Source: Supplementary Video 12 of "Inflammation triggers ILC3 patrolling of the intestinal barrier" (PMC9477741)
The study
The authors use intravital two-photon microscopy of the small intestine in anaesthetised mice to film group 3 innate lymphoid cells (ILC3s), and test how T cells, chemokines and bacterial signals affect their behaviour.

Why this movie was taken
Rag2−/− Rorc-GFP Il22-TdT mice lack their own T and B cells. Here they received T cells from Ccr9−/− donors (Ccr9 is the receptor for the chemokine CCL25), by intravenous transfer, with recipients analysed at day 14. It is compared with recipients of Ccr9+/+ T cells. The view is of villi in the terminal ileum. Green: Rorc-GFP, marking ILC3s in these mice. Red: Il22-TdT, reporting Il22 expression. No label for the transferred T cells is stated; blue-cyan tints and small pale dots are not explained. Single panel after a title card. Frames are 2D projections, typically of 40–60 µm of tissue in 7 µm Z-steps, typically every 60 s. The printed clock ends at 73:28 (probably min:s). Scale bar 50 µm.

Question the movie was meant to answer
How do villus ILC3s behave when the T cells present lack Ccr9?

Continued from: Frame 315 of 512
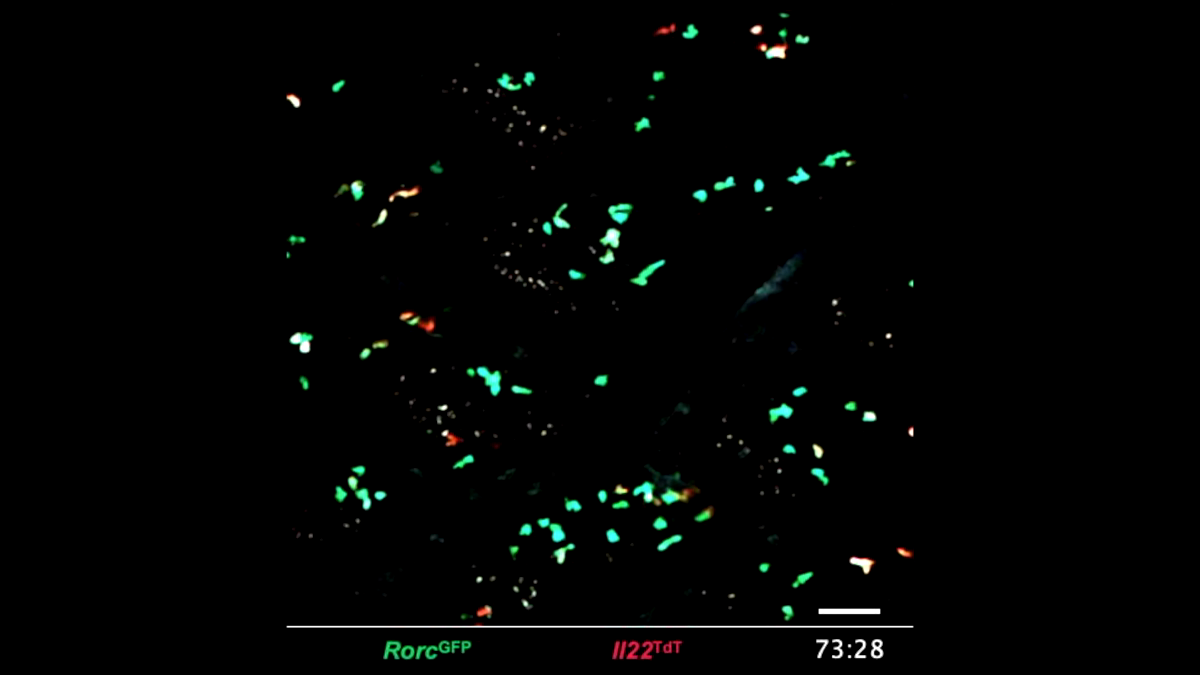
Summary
ILC3s patrol the lamina propria of ileal villi, where IL-23 and IL-1β from myeloid cells can induce IL-22, which supports the epithelial barrier. At the start they were spread singly and in small groups with mixed Il22-TdT histories. Over the first 13 minutes many were already crawling, one covering about 55 µm, while stationary pale dots ruled out tissue drift. Typical cells averaged about 3 µm per minute with no later slowing, but turned often and moved only about 11 µm net in 13 minutes; shorter runs reached 6–12 µm per minute, between compact or forked pauses, probably through actomyosin-driven squeezing. At 30:24 more cells became visible at once and could not be matched to those before, so the recording was probably restarted at another depth or sensitivity. From 32:56 to about 40 minutes, double-reporter cells gathered beside the central dot patch; by 43:04 the group was opening, and it later partly re-formed. Along the upper right track, cells moved both ways, clustering and then fanning out by 60:48. Crawling continued at 73:28. Il22-TdT fell steadily relative to a stable Rorc-GFP signal, by about a third before the break and again after it, probably through bleaching and loss of bright cells from the imaged depth rather than Il22 shutdown.

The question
When the T cells present lack CCR9, many villus ILC3s stay motile throughout, changing shape and direction and making contacts that usually last minutes; a few clusters hold together for the whole recording. The movie answers this descriptive question clearly, as frames 121–155, 208–235, 281 and 311–315 show. It answers the causal question only partly. In a companion movie with CFP-labelled T cells, Il22-TdT cells shifted only about 5 µm net in 8 minutes, against about 10–11 µm here and 11–12 µm in one without T cells. That fits CCR9-deficient T cells sparing CCL25 for ILC3s, but it rests on one movie each, and the labelled T cells' Ccr9 genotype is not stated. Another companion movie of Ccr9−/− T-cell recipients shows slower ILC3s after anti-CCL25, yet cells in an isotype-treated movie without T cells slow over time too. CCL25 is not shown here, and fewer T cells may have entered the villi. Tracking against matched Ccr9+/+ recipients, with villus T cells counted in both, is still needed.

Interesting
ILC3s share narrow routes with two-way traffic, notably on the upper right track (frames 228–301). Fibroblasts, matrix or vessels may guide them, or the long axis of the villus core. I am fairly sure of the opposed movement, unsure of the guide. Labelling vessels, collagen, fibroblasts and epithelium during tracking would test this.

Il22 history does not visibly set motility: Il22-TdT-high, double-reporter and Rorc-GFP-only tracks all average about 2.5–3.5 µm per minute. Confidence is moderate, because Il22-TdT-high tracks become few as that signal fades and the reporter is probably long-lived. Some Il22-TdT-high, Rorc-GFP-low cells may not be ILC3s. RORγt and lineage staining, and Il22 RNA detection, would help.

Some neighbours stay together while others roam: a lower-left cluster, and an Il22-TdT-high cell with Rorc-GFP neighbours usually within about 20 µm, are seen in both stretches. Il22-TdT-rich cells also remain commoner in the left-hand and uppermost tissue than in the lower central tissue (frames 208–315). ILC3s may stay within one villus, each with its own stimulation history. Companion movies with stained nuclei show ILC3s grouped inside separate villi, which supports this, but villus borders are unlabelled here, so confidence is low to moderate. Photoconverting cells in single villi, with epithelium labelled, would test confinement.

